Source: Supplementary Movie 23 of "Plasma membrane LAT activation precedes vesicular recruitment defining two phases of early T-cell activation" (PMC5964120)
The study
The authors image Jurkat T cells activated on antibody-coated glass or by B cells, to learn how LAT, a signalling adapter found both at the plasma membrane and in intracellular vesicles, takes part in signalling microclusters.

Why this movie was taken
It examines vesicle behaviour at the activated cell surface. A living Jurkat cell was dropped on a stimulatory coverslip and imaged by three-colour TIRF-SIM, which shows only the region close to the glass, from 5 min after initial stimulation. It expresses EMTB-GFP (microtubules), Grb2-apple (active microclusters) and Halo-VAMP7 (a vesicle marker). No drug treatment is mentioned. The view is one small, zoomed-in region, shown in red, green and blue; the text available does not say which colour is which marker here. The matching figure marks one tracked vesicle with a gray sphere and a track coloured by time (blue early, red late); the movie may do the same. The clock runs from 00:00:00 to 00:00:38, apparently h:min:s. Scale bar 0.5 µm.

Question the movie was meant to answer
How, if at all, do VAMP7 vesicles move relative to microtubules and Grb2 microclusters?

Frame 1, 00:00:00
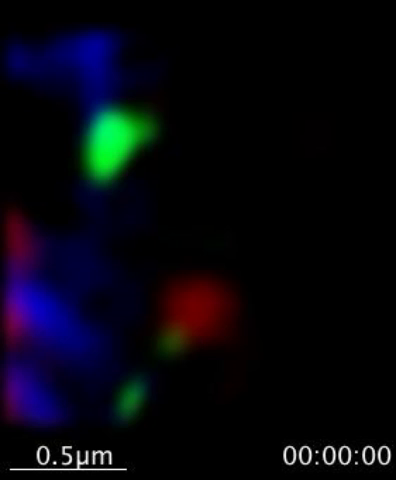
At the stimulated surface of this Jurkat T cell, engaged receptors trigger ZAP-70, which phosphorylates LAT. Phosphorylated LAT recruits Grb2, so Grb2-apple marks active signalling microclusters. LAT also sits in intracellular vesicles, and in other work VAMP7, a vesicle SNARE that drives membrane fusion, has been found on LAT-containing compartments. Motors could carry such vesicles along microtubules, here marked by the microtubule-binding domain EMTB. The experiment asks whether vesicles travel on these tracks and whether they meet microclusters, pass them or stay apart.

The cell is already about 5 min into activation. The elongated bands are microtubules. The other two markers separate by their behaviour across the whole cell, in the study's wider view containing this region: Grb2 forms many clusters across the contact, out to its rim, while VAMP7 forms fewer bodies, mostly within the microtubule zone. The brightest body, abutting a microtubule end, is therefore a large Grb2 microcluster. The rounded body about 0.3 µm across, clear of visible microtubules, is a VAMP7 compartment. Its edge lies about 0.5 µm from the large microcluster, but faint Grb2 already touches it and a small Grb2 microcluster lies nearby. More VAMP7 sits among the microtubules at the cropped edge. Overlap at this resolution shows proximity, not attachment or fusion, and a single frame cannot show transport.

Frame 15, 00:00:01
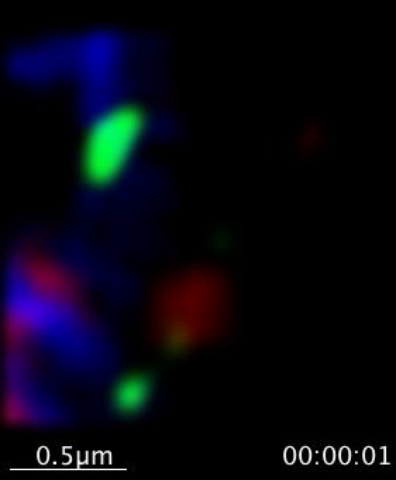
Over this first second the VAMP7 compartment holds its position, shifting only about 0.03 µm, with no microtubule visible beneath it. Kinesin or dynein typically carries cargo at roughly 0.5 to 1 µm/s, so the compartment is probably paused, tethered or not engaged with a moving motor.

Among the microtubules at the cropped edge, VAMP7 signal now lies about 0.2 µm further into the field, alongside a filament. A vesicle carried along that filament would look like this, but one time step cannot tell movement from a second vesicle coming close to the glass.

The Grb2 microclusters stay in place while their signal changes. The large one loses its side lobe and becomes a single elongated shape, which could be one cluster changing form or two neighbours shifting below the resolution limit. The small one brightens and rounds in place, perhaps through new Grb2 docking on phosphorylated LAT or closer contact with the glass, since TIRF excitation falls off steeply with depth. The faint Grb2 at the compartment's edge persists.

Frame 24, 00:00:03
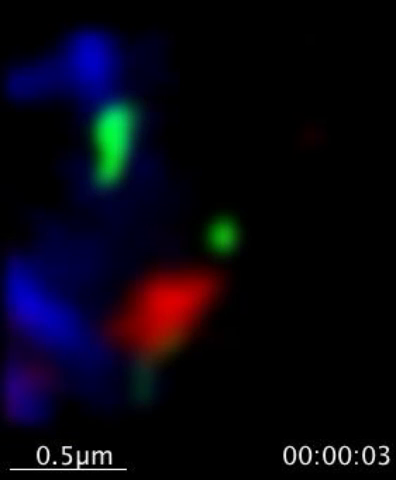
The VAMP7 compartment brightens about fourfold over two steps and stretches about 0.2 µm toward the microtubules, while its centre shifts less than 0.1 µm. Descending toward the glass would brighten it. It may also have gained membrane: the edge VAMP7 signal beside the filament reaches toward it, dims and disappears, as a small vesicle joining it would, but retreat of that vesicle from the TIRF zone fits too.

The Grb2 microclusters change mainly in brightness. A Grb2 spot just beyond the compartment's far edge, barely detectable before, brightens sharply in place, possibly as new LAT phosphorylation starts a microcluster. The small microcluster fades in steps with little displacement, through loss of Grb2 or lifting of the membrane. The large one narrows beside its microtubule without moving. VAMP7 and Grb2 are therefore close, but no sustained transport is visible yet.

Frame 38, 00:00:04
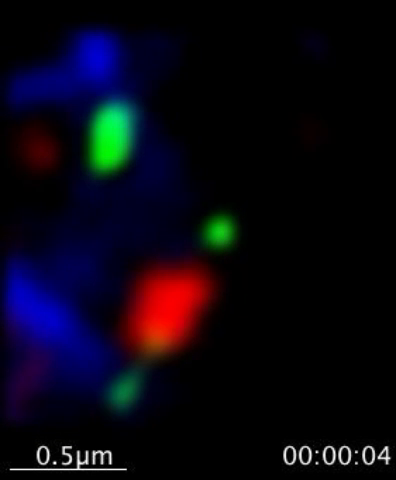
The VAMP7 compartment brightens again and becomes more compact as its extension toward the microtubules disappears. The membrane in that arm may have been drawn into the main body, or the arm may simply have lifted from the glass while the rest settled closer. Its centre moves only about 0.01 µm. A second, faint VAMP7 vesicle appears about 0.3 µm from the large Grb2 microcluster; it probably came down into the TIRF zone, though one appearance is not enough to tell.

The small Grb2 microcluster brightens again, with a tapered end pointing to Grb2 signal at the edge of the VAMP7 compartment. So my earlier loss of Grb2 was temporary. The taper could be an extending cluster or two unresolved ones, and it places active signalling directly against the vesicle membrane. The large microcluster shortens in place and the Grb2 spot beyond the compartment barely moves, so sustained vesicle transport along microtubules is still not evident.

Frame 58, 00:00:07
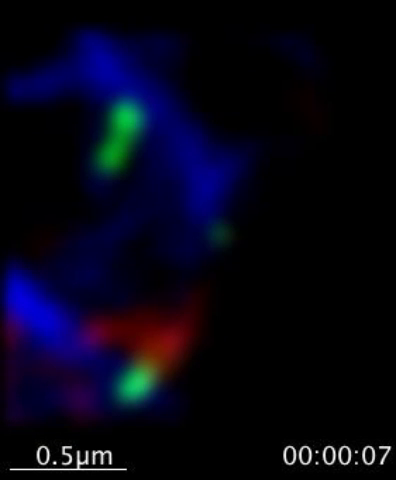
The VAMP7 compartment meets Grb2 directly. At 5 s a bright Grb2 spot overlaps it, and most of the nearby small microcluster's signal lies within its outline at 5 to 6 s; by 7 s a bright Grb2 spot sits at its margin, partly overlapping it. LAT phosphorylation at the contact could recruit this Grb2, or an existing microcluster could be shifting beneath the vesicle. The compartment itself dims to about a third and by 7 s sends an arm toward the neighbouring microtubule. It may be lifting from the glass or being drawn out; no VAMP7 signal spreads outward as fusion would predict.

The faint VAMP7 vesicle near the large microcluster brightens, then fades, so its visit to the membrane zone was brief.

Meanwhile, a microtubule becomes visible along about 0.7 µm past the large microcluster. Faint signal along this path beforehand favours a filament settling toward the membrane over pure growth. The large microcluster briefly resolves into two bodies, so it may contain two neighbouring signalling domains.

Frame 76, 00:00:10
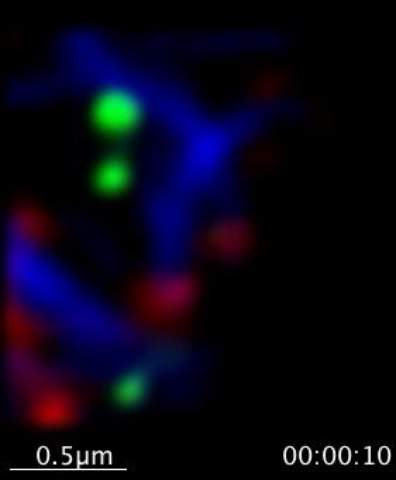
The VAMP7 compartment now leaves the small Grb2 microcluster. Grb2 signal stretches into the compartment at 8 s and overlaps it with two lobes at 9 s. By 10 s the compartment has shifted about 0.15 µm away, leaving a gap of about 0.2 µm, and its rounded body sits at the tip of a microtubule branch that has lengthened to meet it. A motor engaging that microtubule could have pulled it free, although the inner Grb2 lobe also disappears, so part of the separation comes from lost Grb2. The compartment dims at 9 s before recovering, which fits brief lifting during the move.

Other VAMP7 vesicles appear near another microtubule branch and at the cropped edge, consistent with continuing delivery of vesicles to this surface.

The large Grb2 microcluster becomes a dumbbell at 8 s, an elongated band about 0.4 µm long at 9 s, and two round bodies about 0.27 µm apart at 10 s. A cluster may be dividing, or Grb2 may be redistributing between two neighbouring sites; a faint bridge remains.

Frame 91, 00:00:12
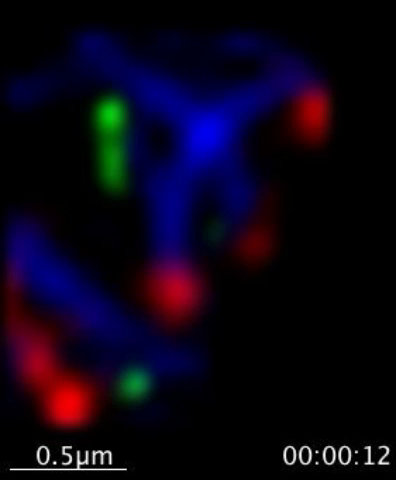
The VAMP7 compartment settles at a microtubule end. It brightens and rounds there by 12 s while moving only about 0.03 µm, and stays about 0.2 µm from the small Grb2 microcluster it left. Docking at the filament tip would hold it, as would a separate membrane tether nearby.

More VAMP7 is reaching the membrane zone. The edge VAMP7 body strengthens, and faint VAMP7 near another branch gives way to a bright vesicle at that branch's tip. Microtubule ends may be where vesicles are delivered or held, though filaments and vesicles could also just be lying close to the glass in the same places.

The large Grb2 microcluster has not clearly divided. Its two lobes stay about 0.27 µm apart at 11 s, but the bridge between them thickens, and by 12 s they form one band a little over 0.4 µm long, so fission looks unlikely. Both lobes then dim through loss of Grb2 or lifting of the membrane. The small microcluster loses its faint extension and rounds up in place.

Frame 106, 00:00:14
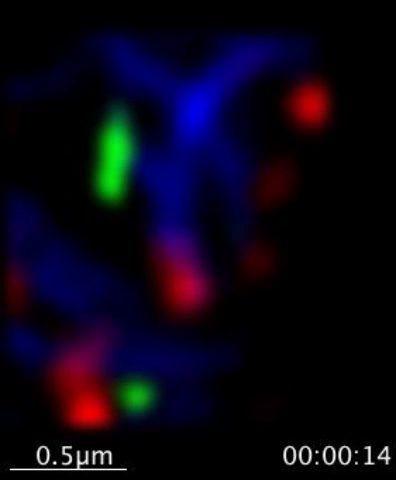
The VAMP7 compartment stretches back over its microtubule end, so its overlap with the filament rises from roughly a sixth to two fifths of its area while its centre shifts about 0.06 µm along it. A motor pulling membrane onto the track would do this, although a filament growing or settling beneath a stationary vesicle fits too.

The edge VAMP7 body comes to abut the small Grb2 microcluster. Its centre shifts about 0.14 µm toward it in 2 s, partly because its far portion fades, while the Grb2 brightens and barely moves. Here a vesicle closes much of the gap to a signalling site, at a speed well below a typical motor run.

The dim VAMP7 signal by another branch becomes two spots. The third branch shifts away from the vesicle at its tip, which persists and rounds up, so a visible microtubule end seems unnecessary for holding it there.

The large Grb2 microcluster shifts its signal along its length, ending nearer the VAMP7 compartment, with its centre moving under 0.1 µm.

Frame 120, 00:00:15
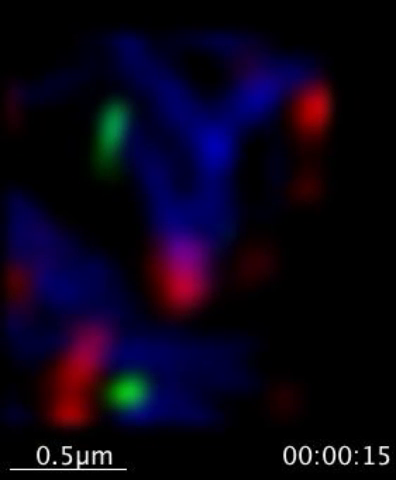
The large Grb2 microcluster loses most of its signal in a single step, starting at the end nearer the VAMP7 compartment; the remainder lies beside the microtubule end and barely moves. Rapid Grb2 unbinding as LAT is dephosphorylated could do this, and local lifting of the membrane from the glass fits equally well. The small microcluster does not dim with it, so a change in overall Grb2 detection is unlikely.

The microtubules are rearranging: their crossing point shifts about 0.17 µm toward the VAMP7 compartment and two strands now converge there, covering about half of it, while the compartment hardly moves. Another branch regains contact with the persistent vesicle beyond its tip. Filaments therefore sweep past comparatively stable vesicles, which would need a tether, or an attachment that slips along the filament.

The edge VAMP7 body stays beside the small Grb2 microcluster, while its signal dims at its base and extends along the microtubules.

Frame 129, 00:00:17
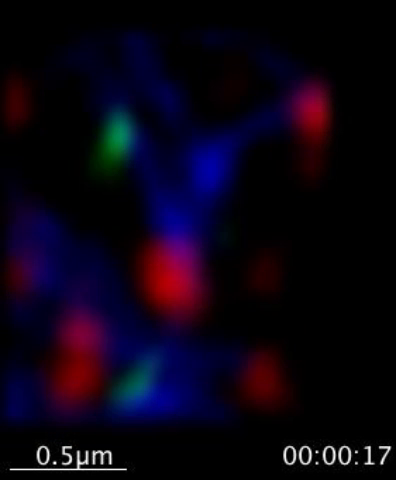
The VAMP7 compartment extends along its microtubule and then draws back. At 16 s it nearly doubles in signal and elongates over the converging filaments, its centre shifting about 0.06 µm along them; by 17 s it has shortened and returned about 0.05 µm. A motor pulling against a tether would give such a small excursion, although movement nearer the glass could reveal more of its length.

Elsewhere two faint VAMP7 spots give way to one brighter spot roughly between them, consistent with vesicles meeting or a new one descending.

The large Grb2 microcluster brightens severalfold along its whole length at 16 s, then dims again by 17 s with little displacement. Such fast recovery shows that the site survived the loss at 15 s; Grb2 may be exchanging, or the membrane may be bobbing. A small Grb2 spot appears beside the VAMP7 compartment at 16 s, then almost vanishes. The small microcluster dims and stretches into a thin, roughly 0.25 µm arm toward the compartment, but its centre barely advances.

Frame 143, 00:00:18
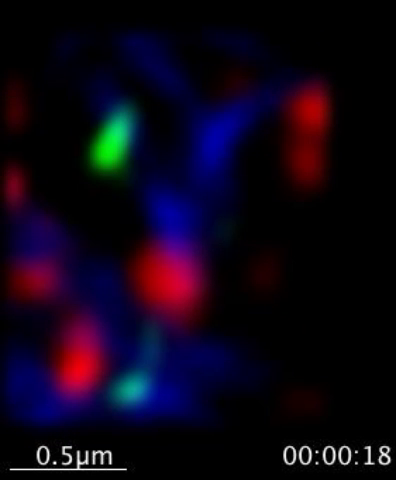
The small Grb2 microcluster reaches toward the VAMP7 compartment by extending rather than moving. Its body rounds up and brightens within about 0.05 µm of its former place, while a faint, thin Grb2 process about 0.3 µm long runs up to the compartment's edge. A string of newly phosphorylated LAT, or membrane drawn along the faint microtubule signal beneath it, could produce this; separate weak Grb2 spots in line are also possible. Whether the vesicle causes it cannot be judged here.

The VAMP7 compartment stays at its microtubule end, moving about 0.02 µm and brightening. The branch-tip vesicle extends into two lobes as microtubule overlap falls, again showing that VAMP7 can stay without a visible filament. The brighter VAMP7 spot suggested to have formed by vesicles meeting largely disappears, so it was no lasting stop. VAMP7 at the cropped edge brightens.

The large Grb2 microcluster brightens again, mostly at the end nearer the compartment, the same end that vanished first at 15 s.

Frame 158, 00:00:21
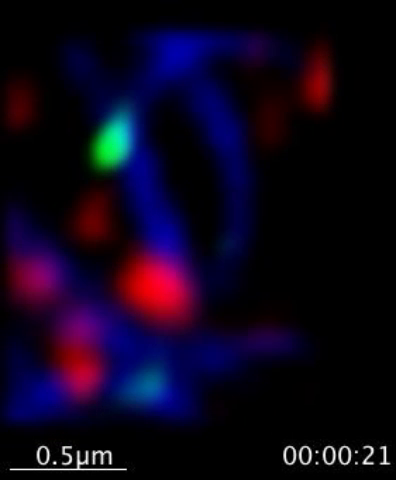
The microtubules rearrange so that one strand runs from the VAMP7 compartment to the side of the large Grb2 microcluster, a plausible track between them. By 19 s a second, faint strand appears beside the one reaching the compartment, and the two then spread about 0.35 µm apart as their junction retreats from it. Sliding or bending of bundled filaments could do this, as could a second filament settling into the TIRF zone. The compartment does not use the track yet: it brightens but drifts only about 0.05 µm.

A smaller VAMP7 vesicle is more mobile. It lies at the cropped edge at 19 s, beside the large microcluster at 20 s, and about 0.25 µm nearer the compartment at 21 s, each step covering 0.2 to 0.25 µm. One travelling vesicle fits, with no microtubule visible beneath it, but separate vesicles appearing in turn cannot be excluded.

The large microcluster swells, shrinks and brightens in place. The small one loses its thin process by 19 s, dims, and re-forms as a broader body over microtubule signal.

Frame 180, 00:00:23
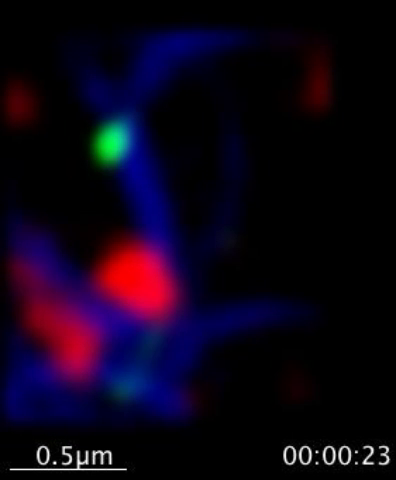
The small, mobile VAMP7 vesicle reaches the large Grb2 microcluster. It shifts a further 0.2 µm, lies against the cluster with slight overlap at 22 s, and is gone by 23 s. Fusion, departure or lifting could each end the visit; no VAMP7 signal spreads outward, and Grb2 falls rather than rises afterwards, so delivery of LAT is not supported here.

The main VAMP7 compartment brightens and broadens, and its centre begins to shift, about 0.1 µm over the two steps. Along the cropped edge, separate VAMP7 bodies give way to one band, through coalescence or by crowding below the resolution limit.

The second microtubule strand reaches closer to the compartment at 22 s, then fades along nearly its whole length by 23 s. Depolymerisation would normally shorten it from the end, so it more likely lifted off the glass. The first strand persists between the large microcluster and the compartment and continues past the compartment's flank.

The small Grb2 microcluster almost disappears at 22 s, then returns with a faint process about 0.2 µm long toward the compartment.

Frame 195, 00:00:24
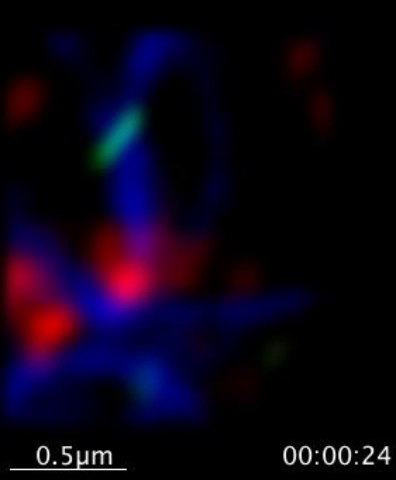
The VAMP7 compartment is shedding or losing membrane at its margin as it edges toward the large Grb2 microcluster. It first narrows while a small VAMP7 body appears beside it, near the second microtubule strand; it then shrinks to a compact core flanked by dim VAMP7 signal. Small vesicles may be budding off or being pulled away, though partial lifting from the glass also fits. The strand linking it to the large microcluster shifts to overlap it instead of skirting it, so the compartment and a possible track now coincide. The edge band resolves into two bodies, so its apparent coalescence did not last.

The large Grb2 microcluster first swells, then becomes a thin, dimmer band about 0.35 µm long lying obliquely across its microtubule, its centre barely moving. Grb2 may be reorganising, or its membrane lifting unevenly.

The second strand briefly reappears along its length, supporting vertical movement rather than depolymerisation. The small microcluster again loses its process, remaining over microtubule signal.

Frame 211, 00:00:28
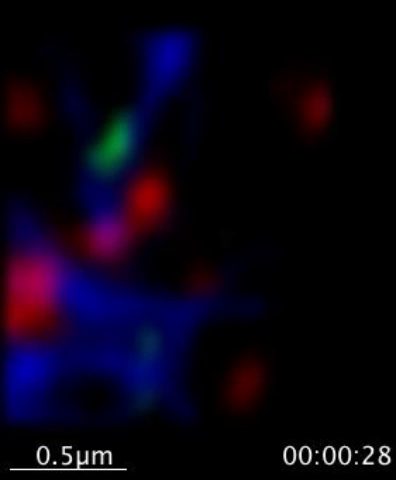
The VAMP7 compartment now moves toward the large Grb2 microcluster. It recompacts by 26 s, so the breakup I described at 24 s was temporary. At 27 s it extends an arm alongside the microtubule leading to the large microcluster, and by 28 s the arm is a bright body about 0.25 µm from the dimmer original core. The compartment's centre advances about 0.24 µm in these two steps, and its gap to the microcluster falls from 0.28 to 0.08 µm, because VAMP7 advances while the Grb2 shifts far less. A motor drawing membrane off a tethered core fits the arm and the transfer of signal, as would a vesicle budding from it; the leading body lies beside rather than on the visible filament, so attachment to it is not certain.

The large Grb2 microcluster goes from a thin band to a bright oval and back, dimmer, staying within about 0.1 µm. The small microcluster's signal shifts about 0.15 µm toward the compartment at 26 s, fades, and by 28 s is two faint spots strung along microtubule signal.

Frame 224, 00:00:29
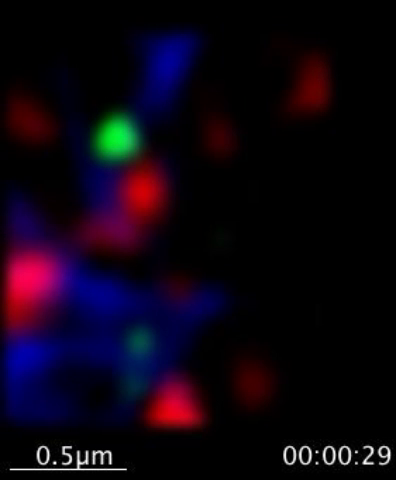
The VAMP7 compartment reaches the large Grb2 microcluster. Its leading body now abuts the cluster, the gap having closed from 0.08 µm to contact, while the original core behind it dims and spreads, as if membrane were still passing forward. The microcluster contracts to a bright, round body and its Grb2 signal roughly doubles in the same step. New docking on LAT at the contact could do this, but the cluster has fluctuated as strongly without a vesicle, so the coincidence is not proof.

Another VAMP7 vesicle appears in one step at the cropped edge, about 0.2 µm from the nearer of the two small Grb2 spots. It may be moving into view or descending to the glass. The other edge VAMP7 body brightens and compacts over microtubule signal.

The two small Grb2 spots brighten, draw slightly closer and shift sideways together, as if embedded in the same moving patch of membrane. The nearby microtubule branch loses about 0.15 µm of visible length, through shortening or lifting.

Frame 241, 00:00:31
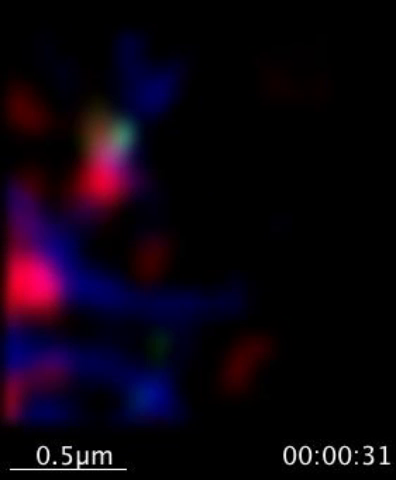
The VAMP7 compartment gathers itself at the large Grb2 microcluster and then moves onto it. At 30 s its two parts form one two-lobed body against the cluster. At 31 s it dims and recoils by about 0.1 µm, keeping an arm along the microtubule; it then rebrightens about 0.16 µm closer and overlaps most of the Grb2. Advance, recoil and renewed advance suit a motor pulling against a tether better than smooth drift. The Grb2 dims several-fold and refocuses almost in place, so it is the vesicle that travels. No VAMP7 spreads as complete fusion would predict.

The new VAMP7 vesicle at the cropped edge makes the fastest run so far: about 0.32 µm by 30 s, passing a small Grb2 spot, and about 0.24 µm more by 31 s, before mostly fading. That is roughly 0.3 µm/s, roughly parallel to the neighbouring microtubules though not clearly on one, and assumes a single vesicle. It contacts Grb2 only briefly. Both small Grb2 spots fade. The neighbouring edge VAMP7 body stays bright.

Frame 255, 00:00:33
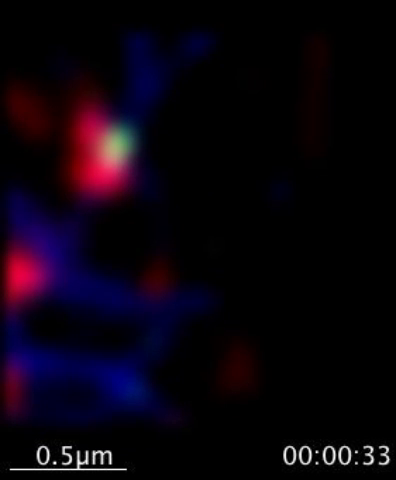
The VAMP7 compartment spreads over the large Grb2 microcluster, turning first contact into extensive overlap. Its signal rises by about 40%, forming a curved body about 0.45 µm long that covers most of the Grb2, and its centre advances another 0.07 µm or so. The vesicle may be flattening against the membrane at the signalling site, or bringing more of its length close to the glass. Its advance is now slowing, which in other work is what vesicles do at microclusters [PMC7870797].

The Grb2 rounds up and brightens a little within about 0.05 µm, between a microtubule end and the vesicle. This fits LAT delivered by the vesicle becoming phosphorylated, but the rise is small and nothing here shows that LAT passes between them.

Of the two small Grb2 spots, one disappears and the other stays faint over microtubule signal. The edge VAMP7 body shrinks as VAMP7 along the adjoining microtubule fades. The microtubules beside the large microcluster spread into a clearer fork, probably through bending or settling rather than growth.

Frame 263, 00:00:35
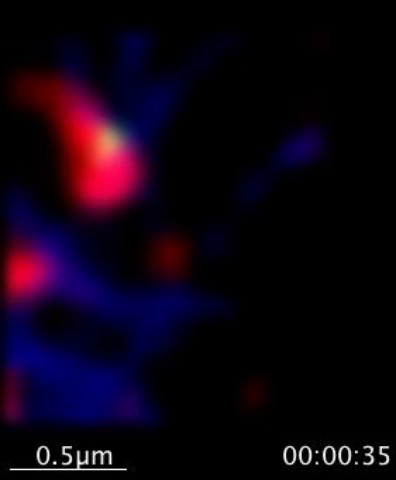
VAMP7 membrane is accumulating at the large Grb2 microcluster. By 34 s the compartment joins a faint VAMP7 vesicle on the far side of the cluster, and by 35 s they form one band roughly 0.65 µm long, brightest just beyond the Grb2 toward the side it came from. Fusion or clustering of vesicles could explain this, as could one compartment stretching past the cluster until it meets a neighbour. The Grb2 lies wholly beneath it at 34 s, then shrinks to a small spot at its flank, moving under 0.05 µm, so the arrival brings no lasting rise in Grb2 yet.

The small Grb2 spot brightens sharply between microtubule branches at 34 s and vanishes by 35 s, showing how briefly Grb2 can concentrate at a site.

A faint, broken microtubule line about 0.65 µm long appears mostly within one step on the far side, too fast for typical growth, so it probably settled toward the glass. Nearby, a small separate VAMP7 vesicle brightens and rounds.

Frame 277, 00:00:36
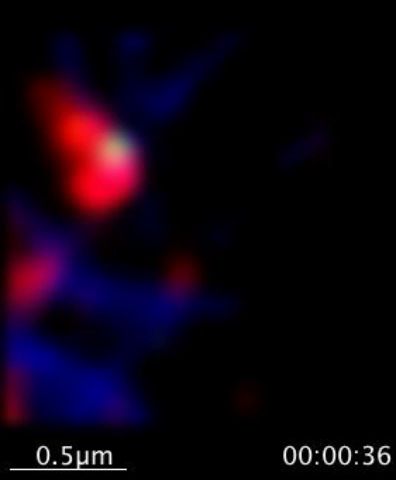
The VAMP7 compartment stays put at the large Grb2 microcluster and reorganises into two concentrations. VAMP7 thins at the band's far tip and builds up in a second bright centre about 0.3 µm from the first, as if the arm were drawing inward or two vesicles were packing side by side. Its centre moves only about 0.02 µm, so transport has stopped for now.

The Grb2 rounds slightly and shifts about 0.04 µm, little changed in strength, so the signalling site survives contact without a burst. The adjacent microtubule branch pulls back by roughly 0.1 µm and its overlap with the compartment falls, so the vesicle probably no longer needs that filament to stay; a tether at the microcluster, such as a SNARE complex, could hold it.

The far microtubule line fades almost entirely in one step, supporting a brief visit to the membrane zone. The edge VAMP7 body dims and stretches along its microtubule, while the small VAMP7 vesicle shifts about 0.1 µm to touch another.

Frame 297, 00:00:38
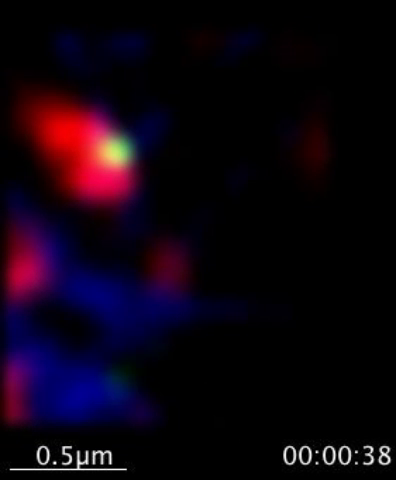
The VAMP7 compartment remains docked against the large Grb2 microcluster, and Grb2 there recovers. The Grb2 stretches slightly at 37 s, then becomes a compact, bright body by the end, its centre within about 0.05 µm and its signal roughly two thirds higher than at 36 s. LAT supplied or phosphorylated at the contact would predict such a rise, but this cluster varied as much before the vesicle arrived. The compartment's two VAMP7 centres persist; the farther one dims at 37 s, then recovers, so the vesicle has not collapsed into the membrane. The adjoining microtubule branch fades into fragments, although a filament deeper in the cell could still be attached.

Beside the other microtubules, a small Grb2 spot reappears at 37 s, then fainter spots occupy slightly different sites.

Overall, a VAMP7 compartment left one Grb2 site, paused at a microtubule end, travelled in steps along a microtubule's line to a second microcluster and stayed there, mostly overlapping it. LAT transfer and fusion remain untested here.

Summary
In this activated Jurkat cell, a VAMP7 compartment moves between Grb2 microclusters. Filament shape identifies the microtubules; Grb2 and VAMP7 were told apart by their whole-cell distribution in the study's wider view of this region, where Grb2 clusters reach the rim and VAMP7 bodies lie mostly within the microtubule zone. The compartment touched a small Grb2 microcluster and overlapped it from 4 to 9 s, left it by 10 s, and lingered at a microtubule end until about 22 s. It then advanced to a large Grb2 microcluster, abutting it at 29 s, overlapping it from 32 s and staying to 38 s. No VAMP7 signal visibly spread as expected for complete fusion.

The large microcluster stayed almost in place, while its Grb2 signal dimmed and recovered several-fold. It formed two bodies at 10 s and one band by 12 s. Microtubules forked, swung sideways and disappeared from the membrane zone, mostly too abruptly for growth or shrinkage.

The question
VAMP7 vesicles do move relative to comparatively fixed microclusters, and microtubules lie close to the route. By 21 s a strand linked the compartment's pausing site to the large microcluster. Between 23 and 33 s the compartment moved about 0.55 µm along that line, in unequal steps with one recoil, averaging near 0.06 µm/s. It then slowed and stayed. A smaller vesicle probably travelled to the same microcluster between 19 and 22 s and vanished, with no microtubule visible beneath it. Another ran about 0.55 µm in 2 s near the lower filaments, passing a Grb2 spot. Other work reports directed vesicle movement between microclusters on microtubules, with slower speed and longer contact there [PMC7870797]; this region agrees. Motor dependence, attachment, fusion and LAT transfer were not tested, and one small region cannot show what is typical. The wider view's clock implies this sequence lasted about 1.7 times longer, so speeds may be overestimated.

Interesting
First, the compartment advanced in bouts: an arm at 27 s, a leading body at 28 s, contact at 29 s, recoil at 31 s. A motor pulling against a tether, or a microtubule dragging the vesicle as it swings, could do this. I am fairly sure of the movement, unsure of its cause. Acute dynein or kinesin inhibition, and brief nocodazole treatment, would separate these.

Second, Grb2 roughly doubled between 34 and 38 s beneath the compartment. Vesicular LAT might feed the site, and other work found microcluster signals rising when vesicles interact with them [PMC7870797]. Confidence is low, because earlier swings without this vesicle were larger. Many contacts aligned in time, with pH-sensitive VAMP7 and a phospho-LAT reporter, would test it.

Third, the compartment stayed at the microcluster as nearby microtubule signal fragmented at 38 s, suggesting another tether, such as SNAREs or actin. Confidence is low, because deeper filaments are invisible. Removing microtubules after arrival, with volumetric imaging, would test it.

